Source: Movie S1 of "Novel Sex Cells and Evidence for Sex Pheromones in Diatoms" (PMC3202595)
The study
The authors examine sexual reproduction in Pseudostaurosira trainorii, an araphid pennate diatom with separate male and female clones and non-motile vegetative cells. They use light microscopy, tubulin immunofluorescence, SEM and experiments with culture filtrates to study the gametes and how the two sexes interact.

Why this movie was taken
It is part of the basic description of living male gametes. It shows one released male gamete with a fine, transparent projection that the authors call a 'thread'. Most such observations used male gametes obtained by placing male and female clones in separate holes of an agar plate, so eggs were not mixed in. Imaging is differential interference contrast with a 100x, NA 1.4 objective, in a single panel. There is no fluorescent marker; colours are those of the unstained cell and the optics. The caption mentions a vacuole but no label marks it. The movie is stated to be real time; no clock or scale bar is visible in the frames supplied. One gamete measured in the study was 4.8 µm across.

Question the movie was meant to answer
What do the male gamete and its thread do over time, and do the cell's position, orientation, shape or contents change?

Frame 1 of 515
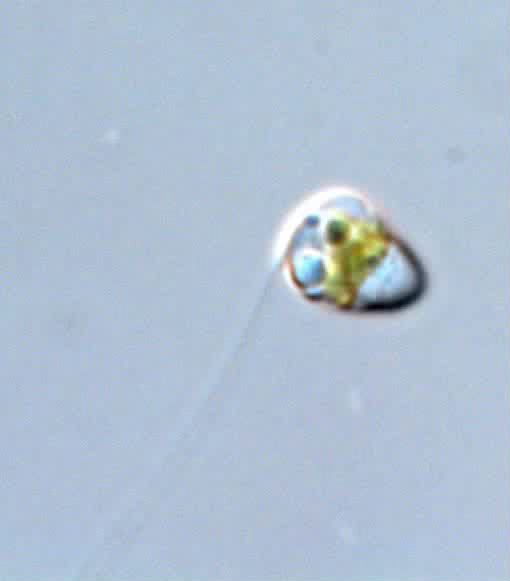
This naked male gamete, released from its silica frustule, carries a single fine thread whose behaviour the movie sets out to follow. Diatom gametes are products of meiosis, and pennate diatoms, unlike centric ones, lack flagellated sperm, so a male cell here must reach an egg by some other means. Gametes of many pennates creep amoeboidly or meet because the parent cells have already paired. In this species the vegetative cells cannot move, which makes the thread an obvious candidate for movement, for contact with the egg, or both. Its tubulin staining would test for a microtubule core, which DIC cannot reveal.

At the start the gamete is a smooth, ovoid cell, with no rigid valves shaping its outline. A lobed, pigmented plastid fills the middle. A large clear compartment occupies the end away from the thread, probably a vacuole, and rounder inclusions, perhaps lipid droplets or small vacuoles, lie on the thread side; the nucleus cannot be identified. The thread leaves the cell margin at one point and runs in a gentle curve for at least two cell lengths before fading, so its tip may lie out of focus or beyond the field. This polarity offers landmarks for detecting rotation, but one frame cannot show whether the cell or thread is moving.

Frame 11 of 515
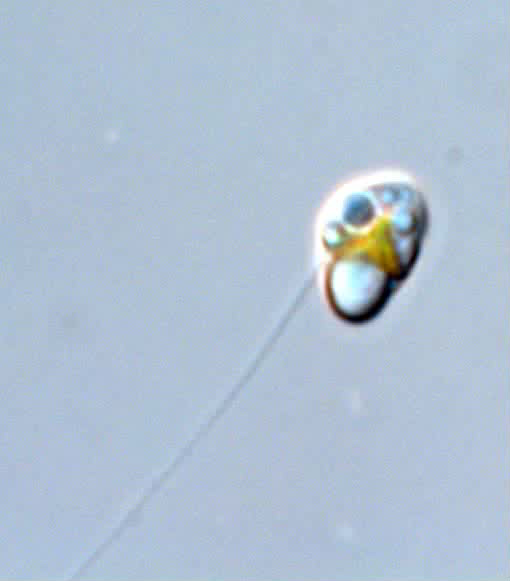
The gamete is actively turning and shifting. Its vacuole-bearing end swings through roughly a quarter turn, fastest at the close, while the body moves about 0.15 cell length away from the visible stretch of thread. Nearby particles stay put, so bulk flow or stage drift is unlikely. In a real-time movie, ten frames probably span under a second, and Brownian rotation of a cell this size should be much smaller.

The plastid narrows to a wedge as inclusions come into view, which fits the whole cell rolling out of plane better than its organelles rearranging. The apparent waist beside the vacuole may likewise be a new viewing angle. The thread looks straighter and crosses the focal plane more fully, yet swings far less than the body. As it sharpens, it shows a small bead about two and a half cell lengths out. The bead moves with the body at an almost unchanged distance, so here the thread shifts along its own line with the cell, not just stretching behind it. Force or torque at its base could drive the turn, but the mechanism is not visible.

The vacuole now lies beside the thread base, so my earlier "end away from the thread" was not a fixed polarity.

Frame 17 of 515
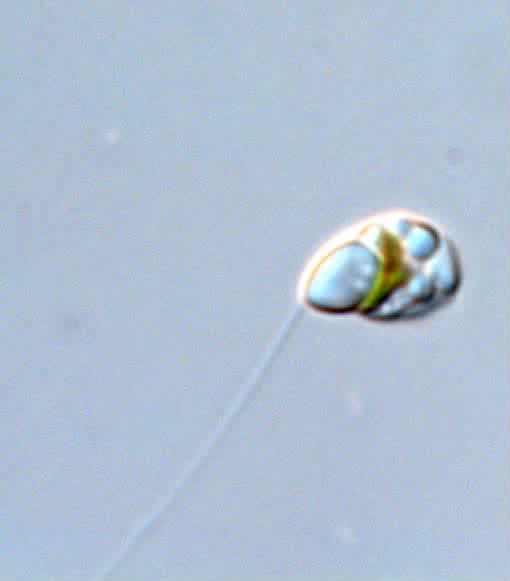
The gamete keeps turning, and its body swivels around the thread more than it travels. The vacuole-bearing end swings about 60° further in apparently the same sense as before, fastest at first and then slowing. By the end the vacuole points down the thread, while the cell's centre has moved only a small fraction of a cell length.

The thread's direction changes by only a few degrees as the line shifts slightly sideways, so cell and thread are not tumbling as one rigid piece. The thread base now appears at the vacuole's tip instead of beside it. The insertion may lie above or below the focal plane and look displaced as the body rolls, or it may be a flexible joint; sliding along the membrane is less likely.

The plastid is now seen edge-on, and small granules come into view in or over the vacuole, again favouring a roll over internal remodelling. Torque near the thread base remains plausible but unseen, and the thread's changed contrast may reflect a shift in focal height.

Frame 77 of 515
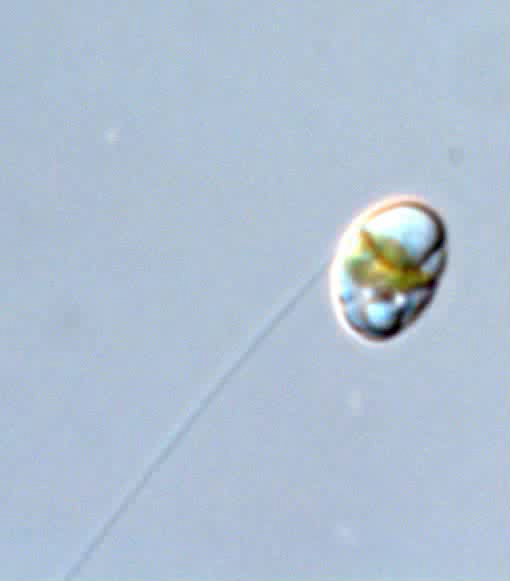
The gamete is now spinning persistently. Its vacuole-bearing end goes round clockwise as viewed, about one and a third turns, with no visible reversal. It is fastest early and then fairly regular, probably over about two seconds at ordinary video rate. Viscosity stops so small a cell almost at once when driving ceases, so sustained one-way turning implies continuous torque rather than coasting or Brownian motion. The thread keeps its direction to within a few degrees, so its long drag, or an anchorage out of view, may resist the counter-torque.

Meanwhile the bead on the thread first moves slightly toward the cell, then reverses about ten frames in and travels roughly half a cell length outward, at perhaps 6 µm/s, until it leaves the field. Another gamete filmed in this study turns clockwise while its thread wraps onto its margin and disappears. Simple winding would only draw the bead in, so an outward bead means separate transport, or a thread being paid out.

The cell margin draws to a peak at the thread base, first opposite the vacuole and later at the vacuole end. Spinning around the thread's axis alone would not produce that swap. I earlier called sliding along the membrane less likely, but a shifting attachment or a cortex moving over the contents now deserves equal weight, alongside three-dimensional tumbling about a fixed joint. The peaks suggest a soft surface under local tension. Net travel remains small.

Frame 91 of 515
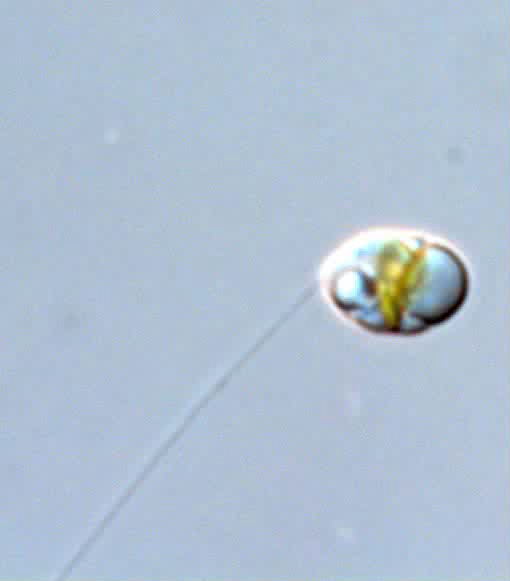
The gamete goes on spinning clockwise, its vacuole end passing through roughly 70° more without a pause, at a little over half its earlier average rate. The turn is now almost in the plane of view: the vacuole, plastid and round inclusion keep their order and swing round together, so the contents rotate as a unit.

The thread does not follow. Its visible base stays on the same side in space, moving from the cell's flank beside the plastid to the end opposite the vacuole, which favours slip between attachment and contents and weakens three-dimensional tumbling about a fixed joint. The soft margin tapers toward the base, suggesting marginal attachment under tension. A fixed insertion on the upper or lower face, near the turning axis, could still look similar if the body hides the first stretch of thread.

The thread bows slightly more, and a new bead emerges beside the cell and runs outward along it, covering more than half a cell length at perhaps 7 µm/s (assuming ordinary video rate). It could be cargo carried along the thread, or a swelling fixed in thread that the cell is paying out. No thrust is evident, since the cell barely travels.

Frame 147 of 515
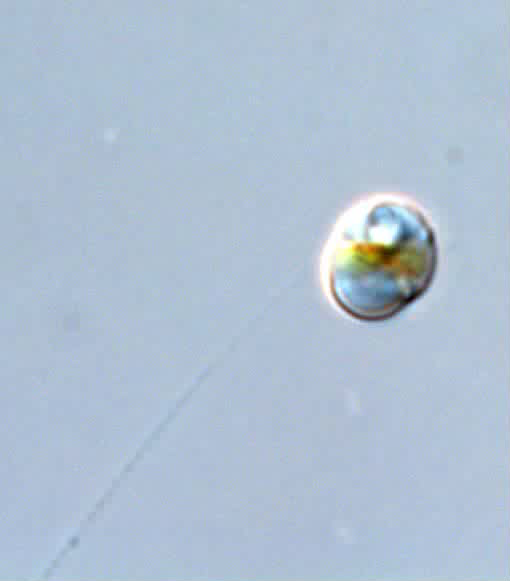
The gamete stops spinning. It turns clockwise through about another 90°, slows within the next 20°, then holds its heading for the second half of the interval, so driving torque has ceased or is balanced, perhaps by contact with a surface. The body then shifts roughly 0.15 cell length, mostly away from the outer thread. Its rounder outline, with plastid overlapping vacuole, probably reflects tilting rather than reshaping.

Meanwhile the bead that emerged beside the cell keeps travelling outward along the thread, continuing after the spin stops. It covers nearly one and a half cell lengths, at perhaps 4 µm/s assuming ordinary video rate. A second bead becomes visible about half a cell length ahead of it and moves the same way at a similar pace, the gap widening only slightly before it leaves the field. Separate cargoes on microtubule motors are plausible, but a thread that lengthens or slides outward, carrying fixed beads, would also keep them nearly in step. The thread fades and partly returns as focus changes, so its dim base does not show detachment.

The background spots stay unchanged through this refocus and may be dirt in the optics, so my earlier use of them against drift was unsafe.

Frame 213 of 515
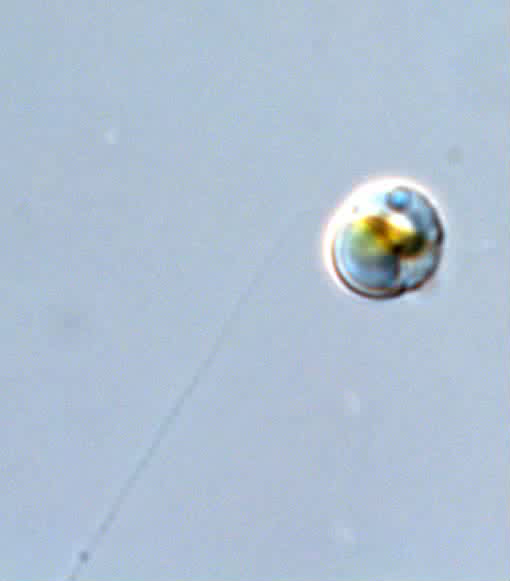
The gamete stays out of its fast spin and makes only a slow roll, gentle until about halfway and then clearer. The vacuole keeps its side, while the plastid band opens into two lobes and the round inclusion moves toward the cell margin. These contents shift together and the outline becomes nearly circular, which fits the cell tilting out of plane better than reshaping. The turn is too slight to require active torque: weak drive, a bent thread relaxing or Brownian rotation could each contribute.

The thread swings by roughly 6°, and its inner stretch now curves sharply toward the cell's flank, so it bends easily. The actual attachment remains too faint to trace. The body shifts by less than a quarter of a cell length, so there is still no useful travel. On the flank opposite the thread, a very faint speck hovers about a fifth of a cell length off the margin, joined to it in a few frames by a fine line; it may be the tip of a second, much finer projection, though a loose particle is possible.

The bead moves slightly farther out, then stalls for most of the interval. Cargo may have paused, or a lengthening thread carrying a fixed bead may have stopped growing.

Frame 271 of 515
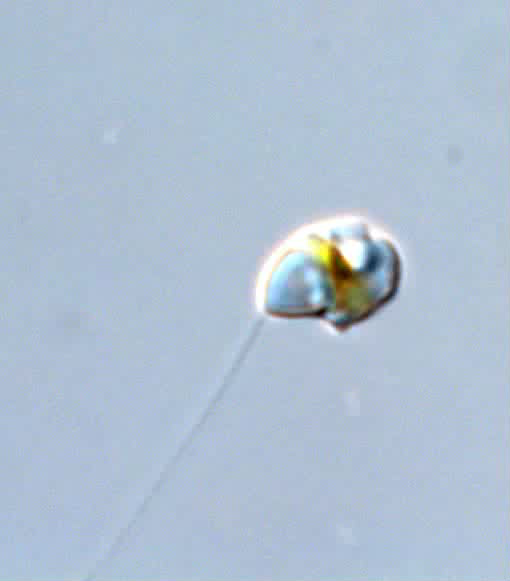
The gamete breaks out of its quiet phase and is now probably being pulled by its thread. A slow roll first brings the plastid broadly into view over the vacuole. Then, mostly in the last ten frames, the vacuole end swings toward the thread, with the contents turning roughly 50–60° clockwise, apparently resuming the earlier sense. The elongated, notched profile returns, supporting tilt as the cause of the earlier roundness.

The body also moves about half a cell length toward the outer thread, its clearest travel yet. The thread straightens and meets the tapered vacuole end, suggesting tension on a soft surface. Reeling in against a distal anchorage, or thrust generated farther out, could pull it; drift remains possible because the thread's far end is unseen.

A small nub swells out from the margin away from the thread and stands clear of it through the quiet phase. As the cell rolls, the nub rides round the margin with the contents to the notch beside the vacuole, so it is attached to the surface: a small membrane bleb is more likely than a passing particle. The bead stays stalled and blurs into the thread before the body starts its fast move, so it cannot distinguish thread shortening from whole-thread movement.

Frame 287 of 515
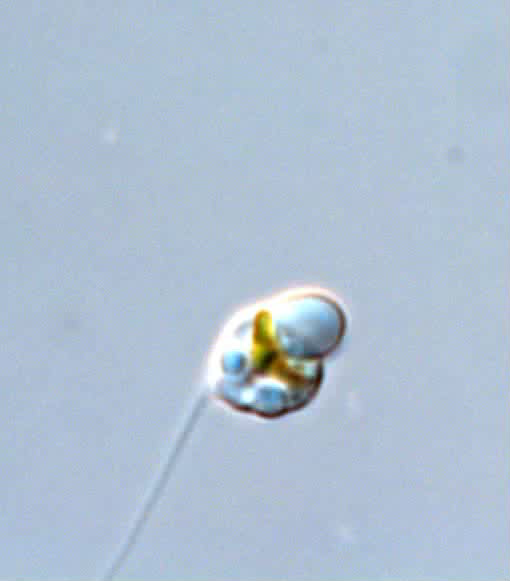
The gamete is now spinning and travelling at once, thread first. Its contents turn clockwise by roughly 140–150°, so the vacuole swings from beside the thread to the trailing side. Over about half a second (assuming ordinary video rate) the body also advances around two-thirds of a cell length, nearly along the thread's line. The thread stays straight and tilts by less than about 10°, which strengthens the case for pulling. Winding the thread onto the margin, as another gamete in this study does while turning clockwise, would give just this combination of spin and thread-first travel if the far end is held. Distal reeling and thrust along the thread remain alternatives, and flow is not excluded.

The base keeps its leading position while vacuole, plastid and then the inclusion-rich end pass it. A fixed joint at the margin would be carried round; winding predicts a stationary departure point, and so does slip beneath a fluid membrane or cortex. The pale peak of margin at the base suggests soft surface under tension.

The plastid becomes three-pronged as more inclusions appear, so the cell is also rolling. The nub disappears with that roll, leaving its nature unresolved.

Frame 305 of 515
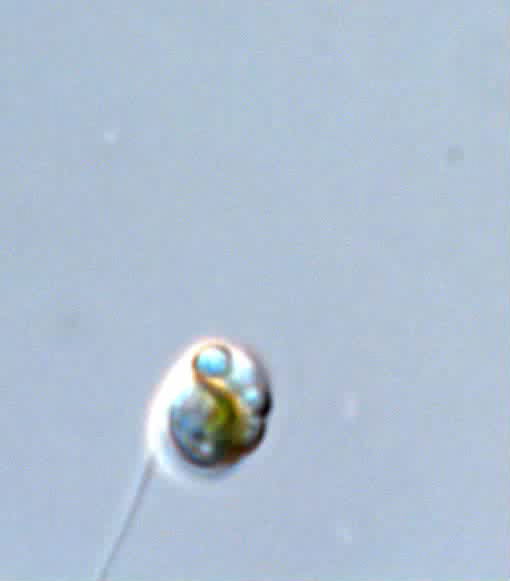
The gamete keeps spinning and moving thread first, and it speeds up partway through. Its contents turn clockwise by another 170° or so, more slowly in the first half and faster in the second, bringing the vacuole from the trailing side back beside the thread. The body advances about 0.6 cell length, mostly in the second half, but that later travel runs partly across the thread's line, so straight towing cannot explain it all. An off-centre swing about the base or drift may contribute.

The margin first draws out into a sharp beak at the thread base, then rounds off as turning and travel quicken. I treated such peaks as signs of pulling tension, but they do not track speed; a joint that sticks, stretches and slips is one speculative explanation.

Vacuole, plastid and inclusions again turn past the thread-facing base, supporting slip. The plastid's final S-shape and overlap with the vacuole fit rolling, while the broad pale rim may be clear cytoplasm or partly defocus.

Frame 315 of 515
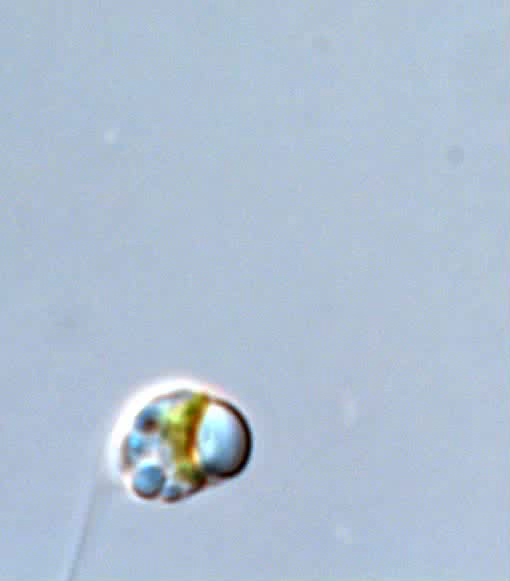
The gamete is spinning harder and still being carried thread first. Its contents turn clockwise by a little over half a turn, so the vacuole swings from beside the thread base round to the opposite end. The turn is fairly even and averages about twice the rate of the last two intervals, implying roughly twice the torque if drag is similar. The body advances about a third of a cell length, mostly in the second half. Its path is only roughly along the thread, which shifts sideways and tilts about 8°, so pulling plus an off-centre swing or drift fits better than pure towing.

The cell also tips out of plane and back: the S-shaped plastid becomes a band between vacuole and inclusions, confirming that viewing angle, not remodelling, made the S. The pale rim does not turn with the contents and thins as the cell levels, so it is probably mostly optical, not clear cytoplasm. The base again stays put while the contents pass it, consistent with slip, though it fades in the final view.

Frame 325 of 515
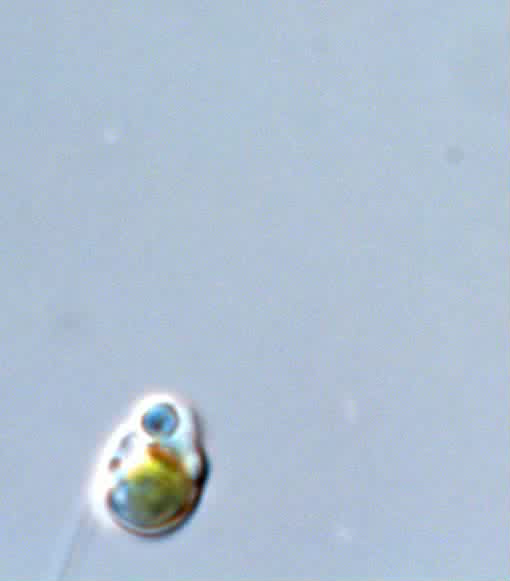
The gamete keeps turning clockwise, but its rotation shifts from a spin in the plane of view toward a roll about its long axis. The vacuole goes from the side opposite the thread base to beside it, roughly 100°, fast at first and slower later. Meanwhile the plastid spreads across the face of the vacuole, and by the end one large inclusion sits centrally at the far end where two were visible. Those changes fit a roll bringing another face into view, with the plastid probably a lobed sheet draped partly round the vacuole. The slower turn in view therefore need not mean weaker torque, since the rotation axis may have tilted.

The body advances about a quarter of a cell length, roughly toward the outer thread, with a clear step in the last frames, so pulling stays plausible. The visible base again keeps its side while inclusions, then plastid, then vacuole pass it. The added roll makes three-dimensional turning about an insertion hidden on one face harder to exclude, so slip is less secure than I implied.

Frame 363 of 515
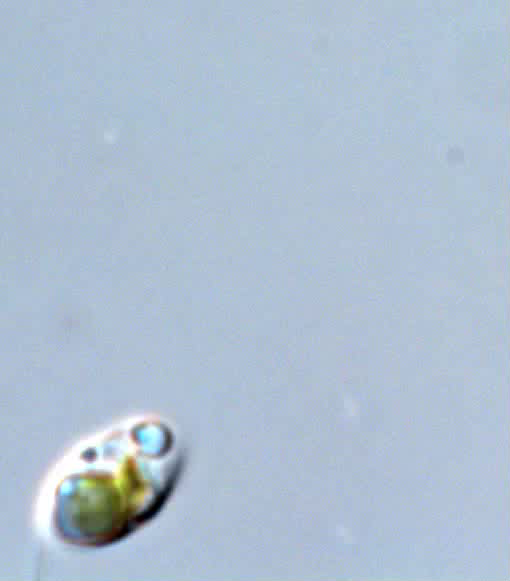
The gamete completes slightly more than one further clockwise turn and comes back to almost the same view, so it is probably repeating a steady three-dimensional rotation. The plastid lies across the vacuole when the vacuole is near the thread base. Half a turn later the vacuole shows clear, with the plastid as an edge-on band and several inclusions exposed. The contents keep their relations as the view cycles, which fits a rigid cell turning about a tilted axis. That tilt could also explain the apparent early rush of the vacuole to the far side, without a burst of torque.

I ruled out spinning about the thread's axis because vacuole and base changed relations, but that holds only if the axis lies in the plane of view. An attachment near the pole of a tilted axis could stay on one side without slip.

The body advances about a third of a cell length, largely across the thread. The short visible stretch tilts roughly 20°, so straight towing is insufficient; pivoting or drift probably contributes.

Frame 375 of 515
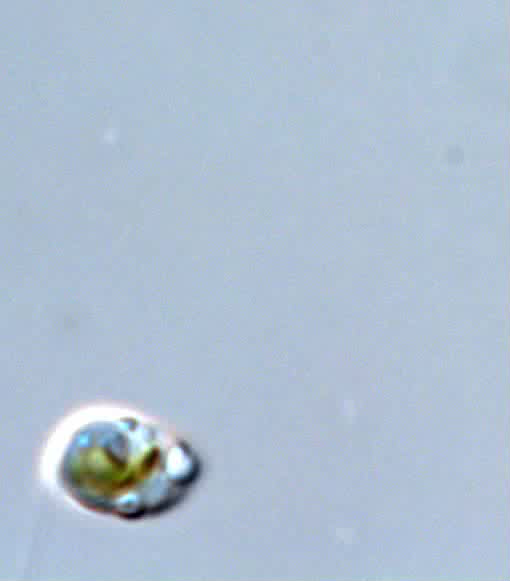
The gamete keeps its clockwise rotation but turns more slowly and unevenly, at perhaps half its recent average rate or less. Its contents swing about 50°, nearly pausing in the second half before a further jerk at the end. Meanwhile the plastid's covering edge draws back across the vacuole and another small inclusion appears at the opposite margin. This is the same uncovering seen in the last cycle, so a rigid cell rolling about a tilted axis still explains it better than plastid movement; foreshortening of that roll may also account for some of the slowing.

The body does not advance. It slips back by roughly 0.15 cell length away from the outer thread, mostly in the final jerk, so steady reeling-in does not fit here. The thread may have slackened or the cell may be swinging off-centre around its base, though drift could do the same. The large inclusion now bulges at the far pole, as expected if only a soft surface covers it. The thread is fainter, so its attachment cannot be judged.

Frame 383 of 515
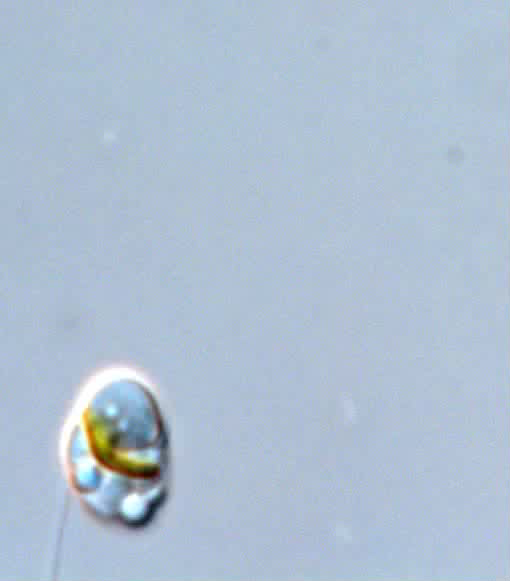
The gamete recovers its clockwise rotation after the near-pause, so the drive had probably not failed. Its contents swing about 65°, steadily at first and up to twice as fast just after midway, taking the vacuole from beside the thread to the side facing away from it. The average rate is close to that of the last full cycle. Uneven turning could come from a tilted rotation axis, varying torque or a joint that catches and yields.

The plastid narrows from a sheet across the vacuole to a sharp, bent edge-on band, while inclusions on the thread-side flank come into view and those on the opposite margin pass out of sight. This again fits a rigid cell rolling, since the vacuole's small granules stay together.

The body slips roughly another tenth of a cell length away from the outer thread, so rotation here brings no thread-first travel. The thread tilts by around 10° and shifts sideways, apparently meeting the inclusion-rich flank. That is compatible with off-centre pivoting, but its insertion remains unresolved.

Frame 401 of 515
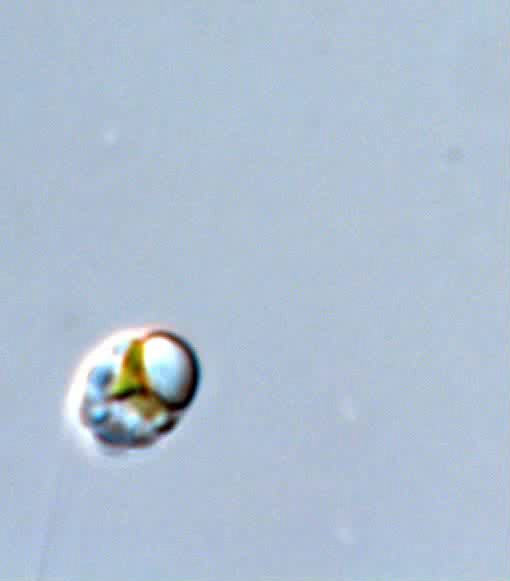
The gamete's clockwise turn dies away as it begins to move with its thread trailing, the reverse of the earlier thread-first travel. The vacuole end swings roughly 45° away from the thread's line, about a quarter of the rate of the last full cycle, and almost all of that comes in the first two-thirds. The body shifts about 0.4 cell length away from the outer thread, mostly in the second half, when it is hardly turning. Reeling-in cannot explain this. A push from the thread, recoil of a bent thread or drift all could, and the unseen far end leaves them unresolved.

Some of the slowing may be foreshortened roll: the outline shortens, and the plastid changes from a curved band to a three-pronged shape seen before. Meanwhile the vacuole brightens and loses its granules, while the large inclusion darkens. That opposite contrast suggests a change in focal height across compartments of different refractive index, not a change in contents. The thread fades over the same period, so its gap from the cell does not show detachment.

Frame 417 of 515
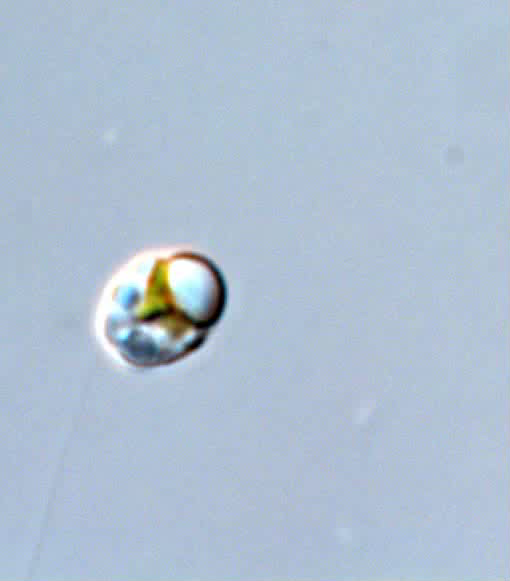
The gamete has stopped turning and is gliding steadily with its thread trailing. The body advances roughly 0.6-0.7 cell length, nearly along the thread's line, at perhaps 6 µm/s if the movie runs at ordinary video rate. Vacuole, three-pronged plastid and inclusions keep their arrangement and heading, so neither rolling nor internal remodelling is evident. Earlier the cell spun with little travel; now it travels with almost no spin, so rotation and translation are separable and may depend on how the thread is acting or loaded.

The thread stays nearly straight and tilts only about 5°. It could be pushing from behind, lengthening against a distal hold or merely being dragged; without the bead or tip, sliding and lengthening look the same. One nearby speck shifts slowly across the cell's path instead of sharing its travel, which weakens uniform flow as the cause, though the speck may lie at another depth. The faint proximal thread still hides its attachment.

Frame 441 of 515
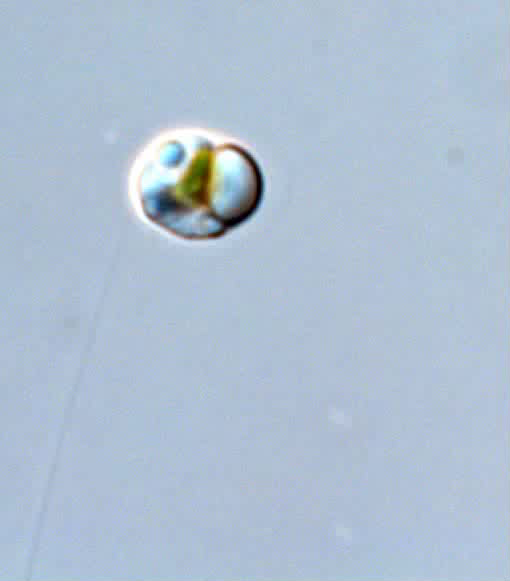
The gamete keeps gliding with its thread trailing, now turning slowly as well. It advances almost a full cell length at nearly constant speed, about 5 µm/s at ordinary video rate. Its path matches the thread's line to within a few degrees, and the thread neither swings nor bends, so the visible stretch simply gets longer. Force directed along the thread is plausible, but axial sliding and lengthening still look identical without the tip.

The contents turn gradually clockwise by roughly 25–30°. The plastid's three prongs close into a wedge overlapping the vacuole as the round inclusion nears the leading margin, again suggesting a rigid roll. The thread's line meets the cell's flank off-centre, where a push would favour this clockwise turn and passive drag would oppose it. That only hints at pushing, because the cell also turned clockwise when travelling thread first.

The speck that shifted earlier creeps a little farther the same way, then swings back past its starting place while the gamete glides steadily on. Uniform flow would not move the two so differently, but the speck may be tethered or stirred by the passing cell.

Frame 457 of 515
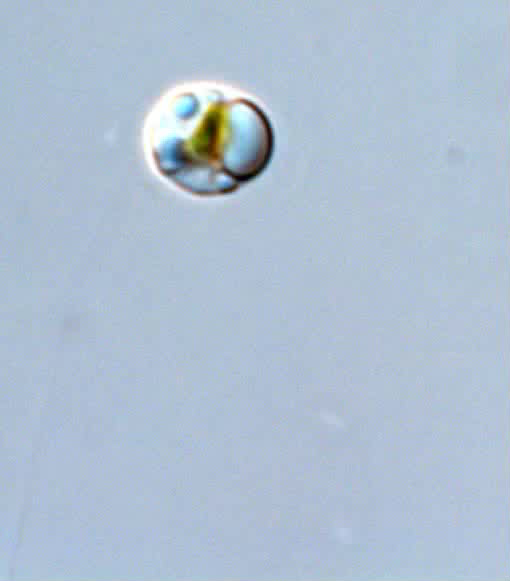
The gamete keeps gliding with its thread trailing but has slowed, and it gains no lasting rotation. The body advances roughly 0.35-0.4 cell length along the earlier thread line, at perhaps 3 µm/s at ordinary video rate, a little faster midway. Whatever drives the glide is therefore weaker or meeting more resistance, though it has not stopped.

The vacuole and plastid rock about 10° clockwise together, then swing back to nearly their starting heading. Brownian rotation could contribute to so small a rock, as could a flexible joint springing back. I suggested that an off-centre push drove the previous clockwise turn; travel without net turning now weakens that hint.

The thread's visible outer part moves slightly sideways, away from the line it had held. Simple sliding or lengthening along that line would not do this, so bending, tilting or drift must contribute. The stretch near the cell fades, probably out of focus, leaving the attachment unresolved.

